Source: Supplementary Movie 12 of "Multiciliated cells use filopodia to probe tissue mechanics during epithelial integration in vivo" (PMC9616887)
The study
The authors film the skin of living Xenopus laevis embryos, where multiciliated cell (MCC) precursors move up from a deeper layer and join the surface sheet of goblet cells. They ask how the arriving cells and the overlying sheet affect each other mechanically.

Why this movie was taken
It follows the goblet cell junctions and vertices overlying an MCC at an early stage of integration, when MCCs can still move among several vertices. No perturbation is stated. Green is LifeAct-RFP driven by the MCC-specific α-tubulin promoter, reporting F-actin in MCCs. Magenta is listed as SF9-3xGFP, an intrabody for non-muscle myosin II, in goblet cells; it outlines their junctions. (A related figure panel uses a goblet cell actin marker instead; we follow the movie's description.) Single panel, confocal, surface view. The printed clock runs from 0 to 78 min over 40 frames, about 2 min apart. Scale bar 10 µm. Black margins in the last frame suggest the image was shifted to keep the region in view.

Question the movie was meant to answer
Do the lengths of goblet cell junctions and the positions of their vertices change over time, and is any change related to where the MCC signal lies?

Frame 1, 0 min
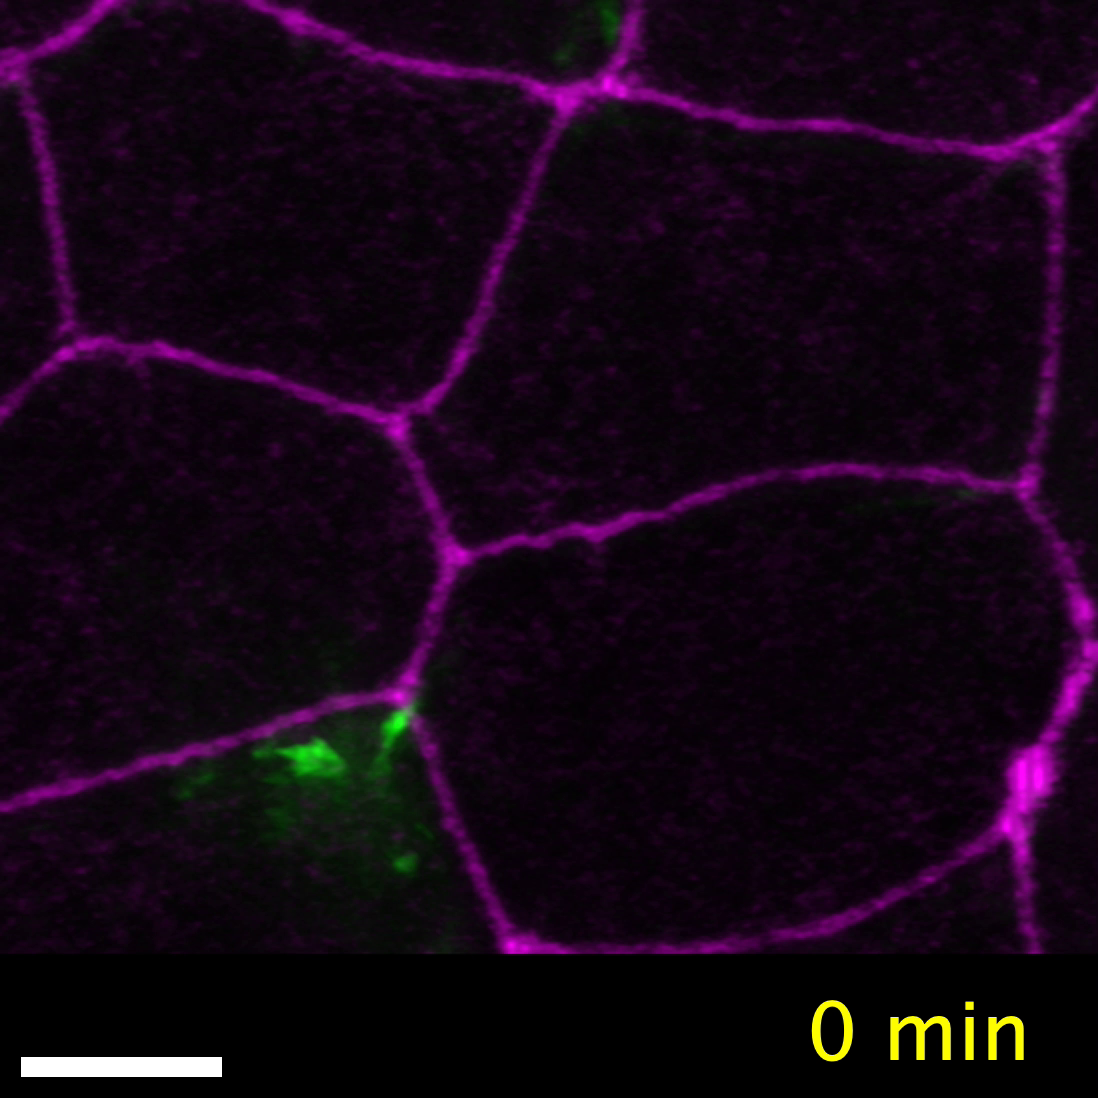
The skin here has two layers working against each other: a sealed sheet of goblet cells and, beneath it, multiciliated cell (MCC) precursors looking for a way in. Goblet cells adhere along junctions backed by actin and myosin II, whose contractility puts the sheet under tension; three or more cells meet at vertices. From other work, MCCs crawl under the sheet, probe it with actin-rich protrusions and insert at vertices, where they later open an apical surface. The movie asks whether junction lengths and vertex positions shift during this search, and whether they do so near the MCC.

At the start the goblet sheet is closed, with continuous myosin-labelled junctions and no MCC apical domain among them. One MCC lies mostly under a single goblet cell. Its LifeAct signal is concentrated in a finger reaching a three-cell vertex and in a separate patch under that goblet cell, amid a faint haze that is probably its deeper body. From the contacted vertex, two short junctions of about 7 µm each lead to two further vertices, possible alternative sites for this MCC. A second MCC shows weakly near another pair of closely spaced vertices. One frame cannot show whether the MCC pulls, pushes or merely touches.

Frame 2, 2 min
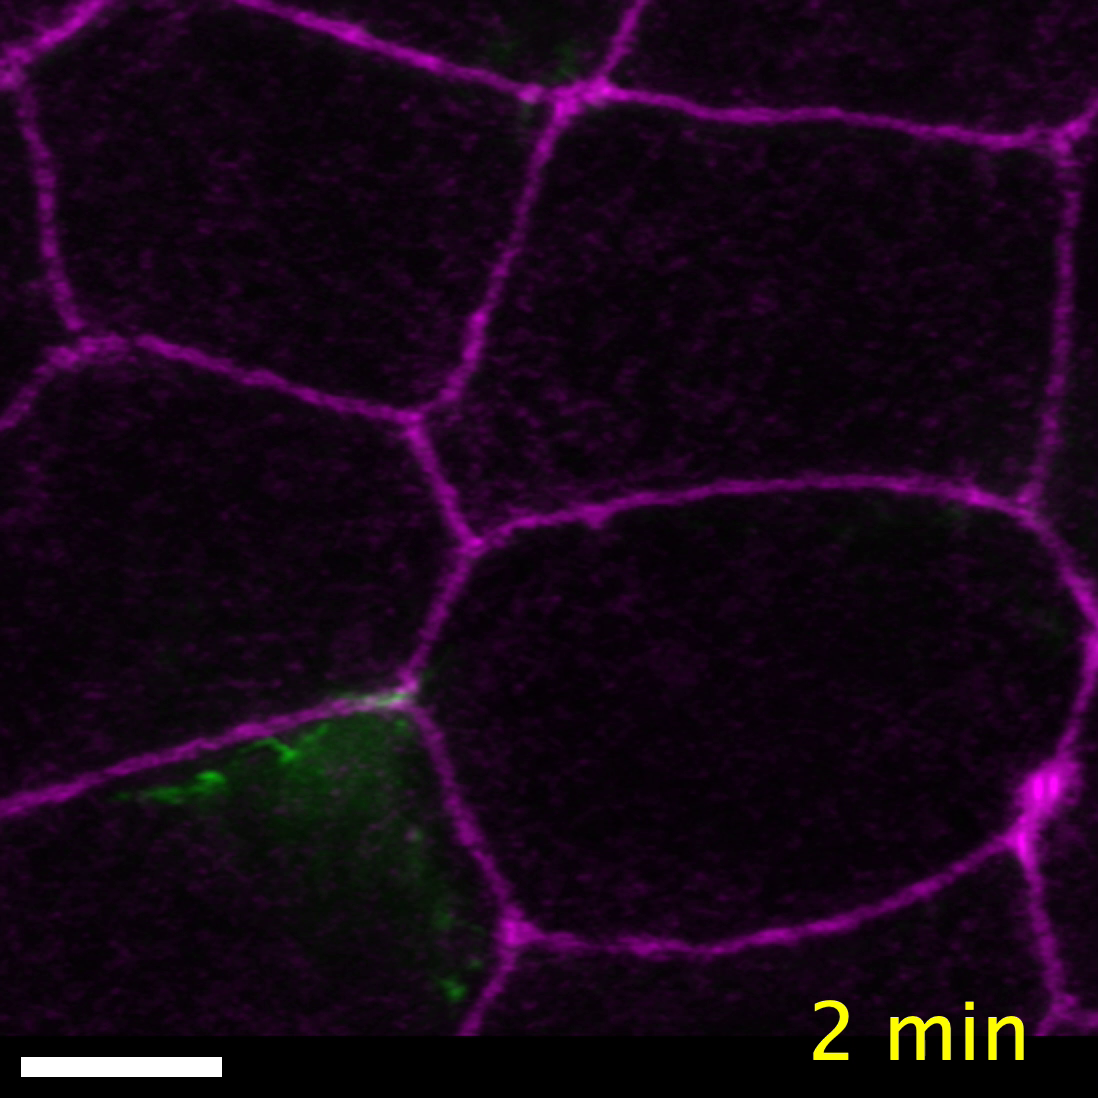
The MCC is remodelling its protrusions within two minutes while staying at the same goblet vertex. The finger that reached the three-cell vertex is gone, and LifeAct now forms a thin band overlapping the junction beside it. New bright actin streaks lie farther along that junction, and the haze has widened to fill the corner of the overlying goblet cell, with small spots toward the next vertex. This fits a cell spreading and probing along both junctions, probably by rapid actin turnover, although a slight focus change could also reveal more of its body.

The goblet sheet remains closed and keeps its neighbours. The short junction leaving the contacted vertex measures about 8 µm instead of 7, while the next stays near 7 µm. Junctions far from the MCC also shift, so this one step cannot be assigned to MCC pulling or pushing. The second MCC's signal has faded, and its nearby vertices remain close together.

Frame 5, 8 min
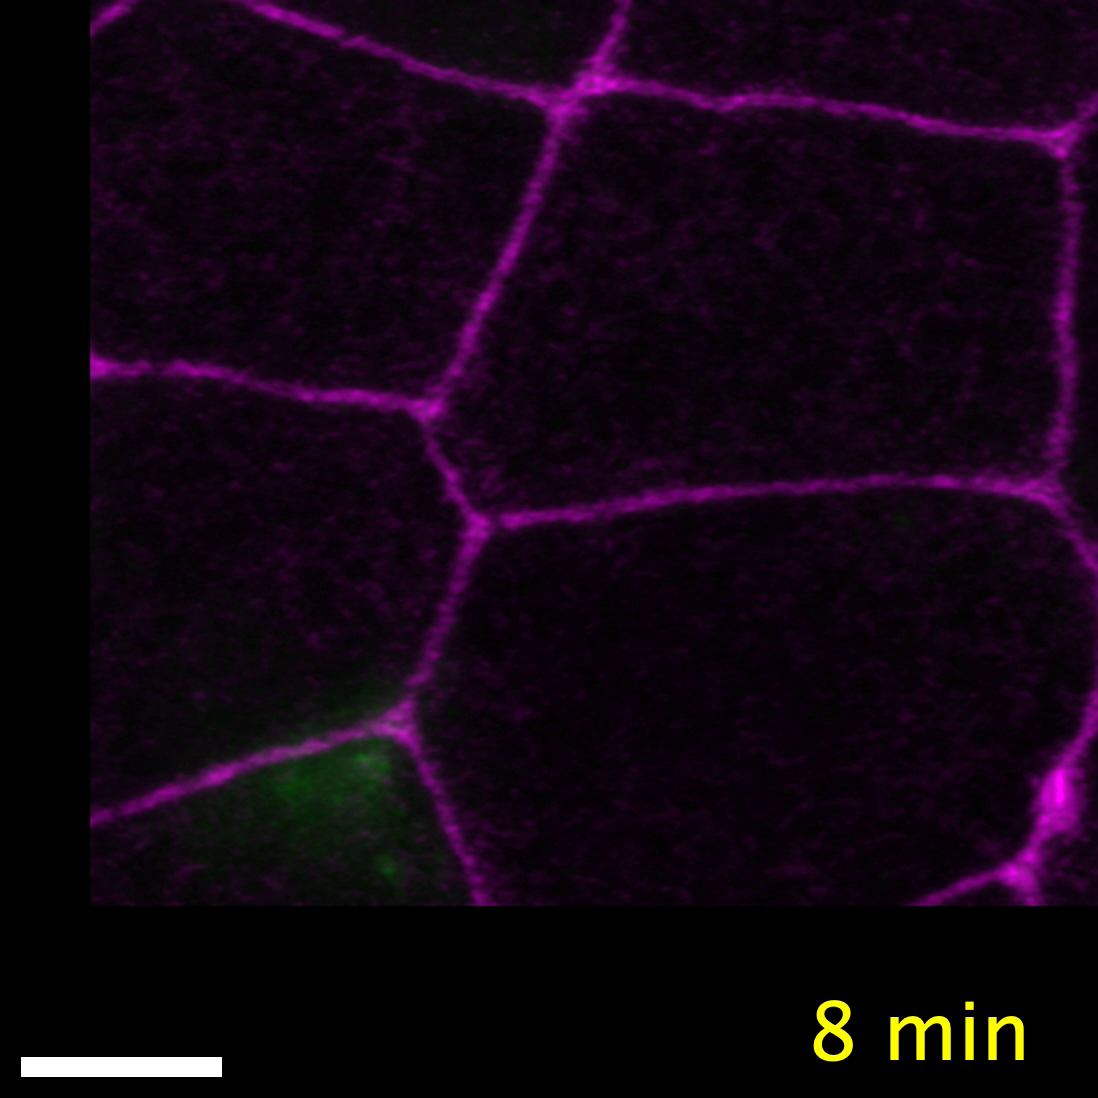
The goblet vertex the MCC keeps contacting is now moving toward that cell, and the junctions around it change unequally. The short junction leaving this vertex lengthens from about 8 to 9.7 and then 10.5 µm by 6 min, where it holds. The next junction, farther from the MCC, shortens slightly from 7 to about 6 µm. Most radiating junctions change by less than 1 µm, but the far side of the neighbouring goblet cell also lengthens by about 2 µm between 2 and 6 min, so stretch of that whole cell may contribute.

Meanwhile, the MCC's streaks break into spots, and by 6 min its LifeAct reaches past the vertex under the neighbouring goblet cell, beside the lengthening junction. By 8 min this extension has faded, leaving a diffuse patch under the original goblet cell, so the probe was brief. The second MCC also flares once more at its own vertex pair at 6 min, then dims. The contacting MCC may be pulling its vertex, but uneven goblet contractility could move it too. A myosin-rich spot persists on that far junction with no LifeAct at the spot itself, although weak LifeAct, probably of another MCC, flickers near the junction's other end.

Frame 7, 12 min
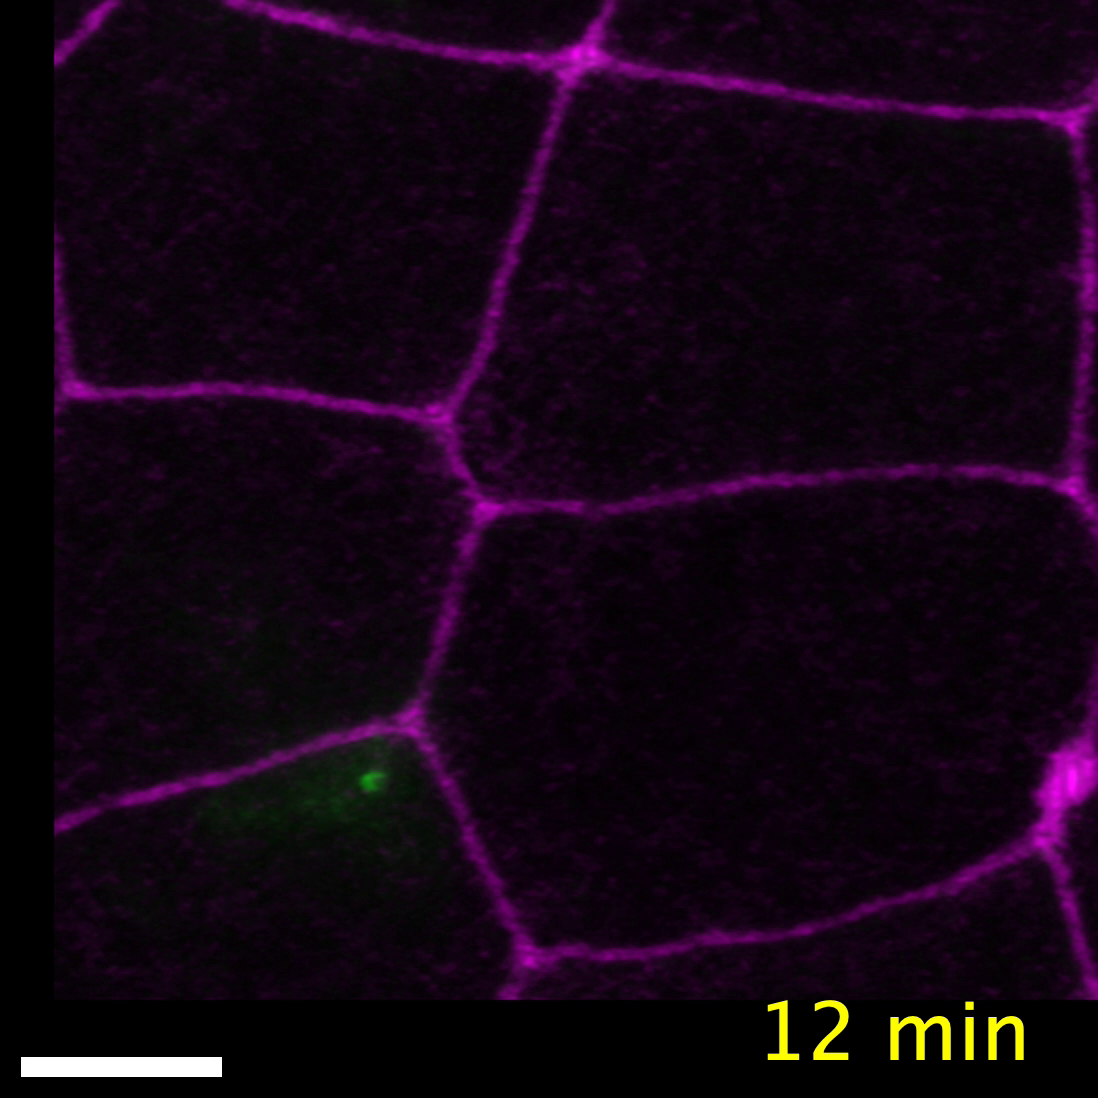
The goblet sheet keeps changing, but the selective change is now the shrinking of the second junction rather than stretching at the contacted vertex. That junction, one vertex away from the main MCC signal, falls from about 6.4 to 5.7 and then 5.2 µm, without visible extra myosin along it. Its two vertices approach each other, which could begin a neighbour exchange, although none has occurred. The contacted vertex's junction gains less than 1 µm, reaching about 11 µm. Junctions far from the MCC lengthen by similar or larger amounts, so this small gain may reflect sheet-wide deformation rather than local pulling.

The MCC meanwhile narrows its actin activity: its diffuse patch resolves into small spots and then one bright focus, 3–4 µm from the vertex under the same goblet cell. This may be a compact protrusion or a retracting one, though focus could contribute. Myosin at the distant junctional spot broadens and brightens without LifeAct, showing that goblet contractile machinery can remodel away from visible MCC actin.

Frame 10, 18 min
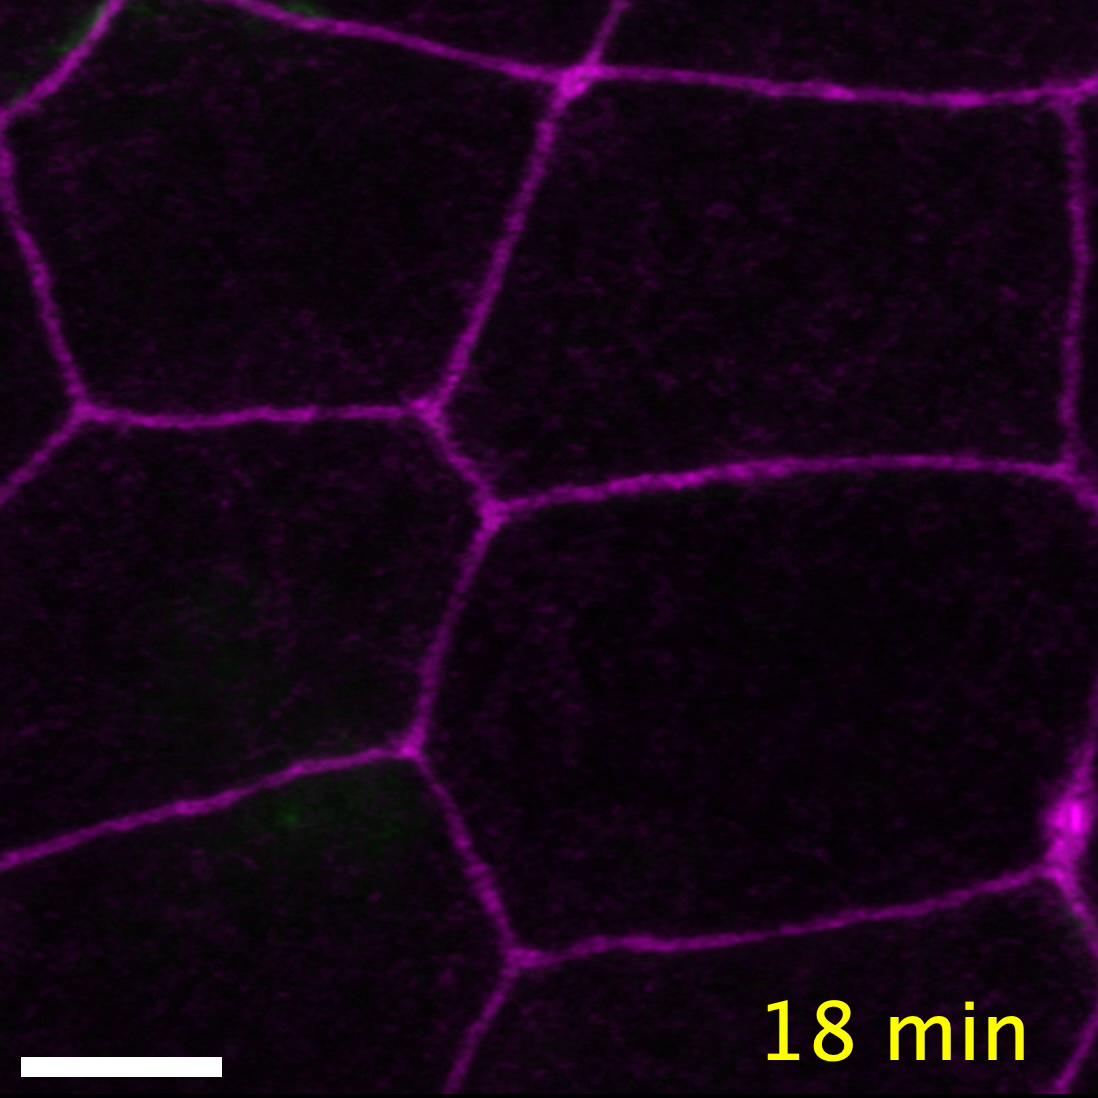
The goblet junctions are being reversibly remodelled. The second junction reaches about 5 µm by 14 min, then regrows to about 6 µm by 18 min without losing a contact. This weakens my earlier suggestion that its shrinkage might begin a neighbour exchange.

The vertex the MCC had contacted now moves steadily away from that pair of vertices. The junction joining it to them lengthens from about 11 to 12.5 µm, while the one leaving its other side shortens from about 13 to 11.5 µm, so length is redistributed across this vertex.

The MCC breaks its bright focus into short streaks at 14 min, but by 16–18 min only haze and a small spot remain under the same goblet cell. A fainter, separate haze persists beneath the neighbouring goblet cell beside the long junction, so part of the MCC, or another one, probably lies there below focus. Probing has probably subsided, or its actin has dropped out of the plane. The vertex keeps moving as LifeAct fades, so displacement does not track actin visible at the surface. On the opposite side of the neighbouring goblet cell, the ends of the junction bearing the myosin spot separate by about 2 µm with almost no LifeAct nearby until a small spot appears at one end at 18 min, so broader goblet-cell deformation could contribute.

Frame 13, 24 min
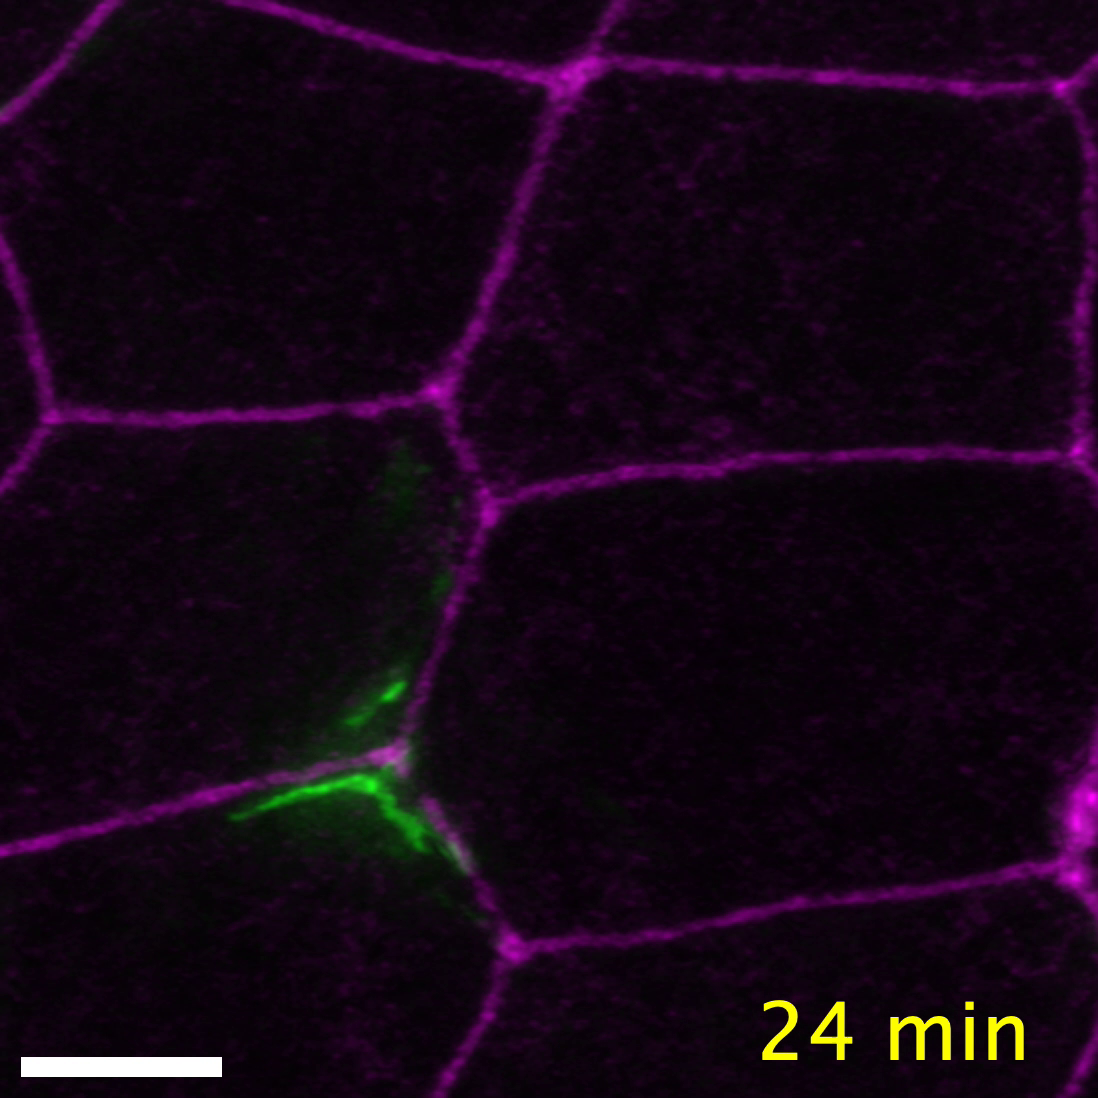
The MCC resumes probing the goblet vertex it contacted earlier, so the quiet spell in my last note was a pause or a move out of focus. Its LifeAct stays faint to 20 min and returns as thin streaks on both sides of the vertex at 22 min. By 24 min it has become a bright, bent bundle, about 12 µm long, running along the two junctions that frame this corner of the original goblet cell.

Under the neighbouring goblet cell, the MCC also forms a short streak and weaker patches beside the long junction, ending a few micrometres from the paired vertices. It is probably holding one vertex while exploring others.

The sheet barely responds so far. The long junction stays near 13 µm, with fluctuations, and the second regrows to about 6.5 µm. A goblet junction with little MCC signal lengthens more, by about 2 µm. The bundle may pull or simply brace the corner; MCC myosin is unlabelled, so its contractility cannot be judged.

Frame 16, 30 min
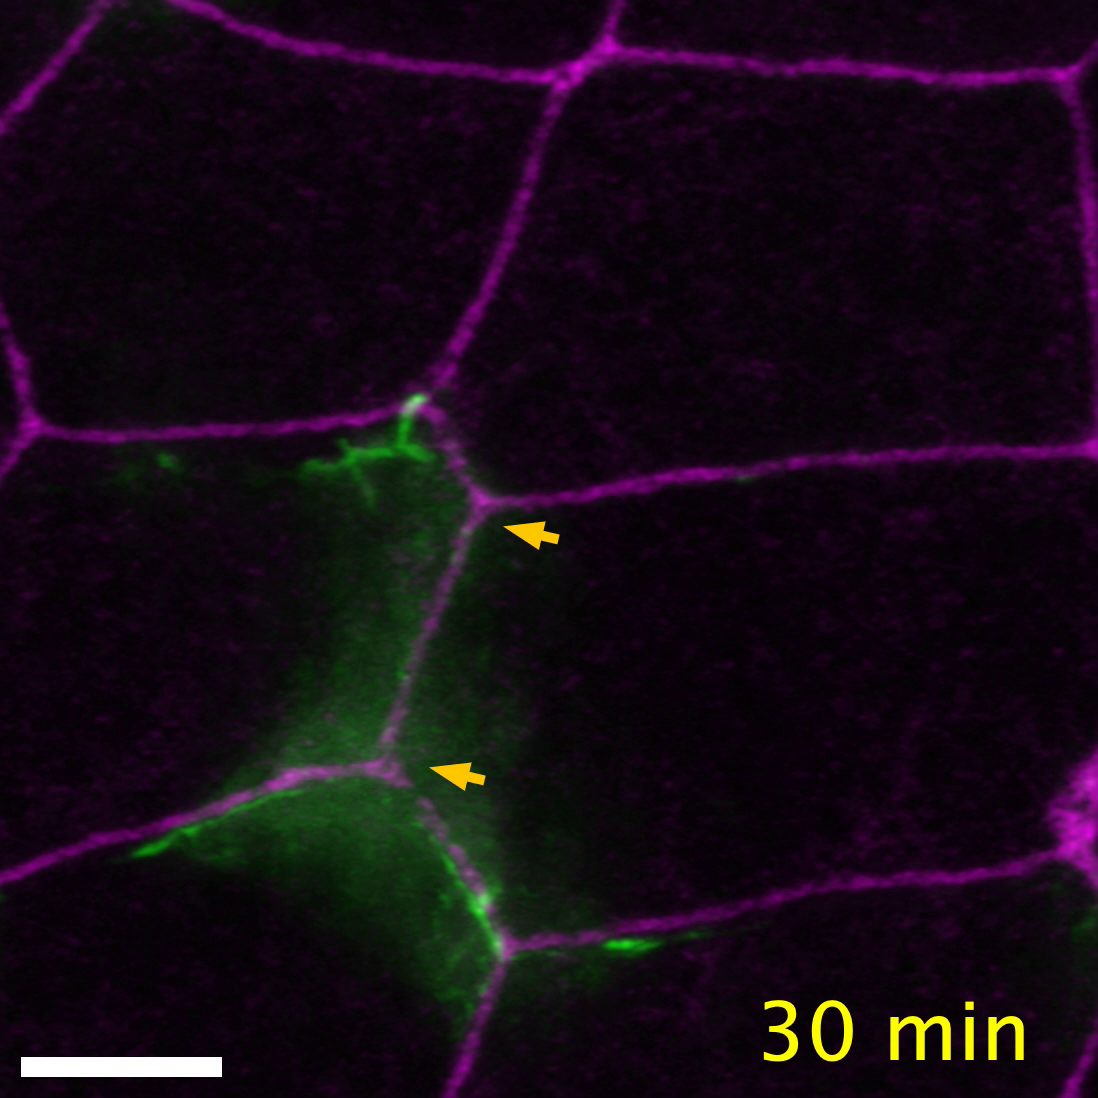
The MCC now spreads beneath three goblet cells and bridges four vertices. LifeAct haze fills in on both sides of the long junction between the arrowed vertices, linking signals that were separate and supporting the idea that one cell was probing several sites. Its body has probably flattened or risen toward the sheet, though a focus change could add to the haze.

The bent bundle breaks up by 26 min, and the MCC moves its brightest actin outward. Protrusions reach the far vertex of the short second junction by 26 min, touch both of that junction's vertices at 28 min, and form a branched structure by 30 min. At the opposite end, streaks pass the next vertex.

The long junction dips to about 12.4 µm, then lengthens to 13.9 µm, while the second shortens from about 6.8 to 5.5 µm. These changes coincide with MCC spreading, which could push or pull vertices, but they remain near earlier fluctuations, so causation is unproven.

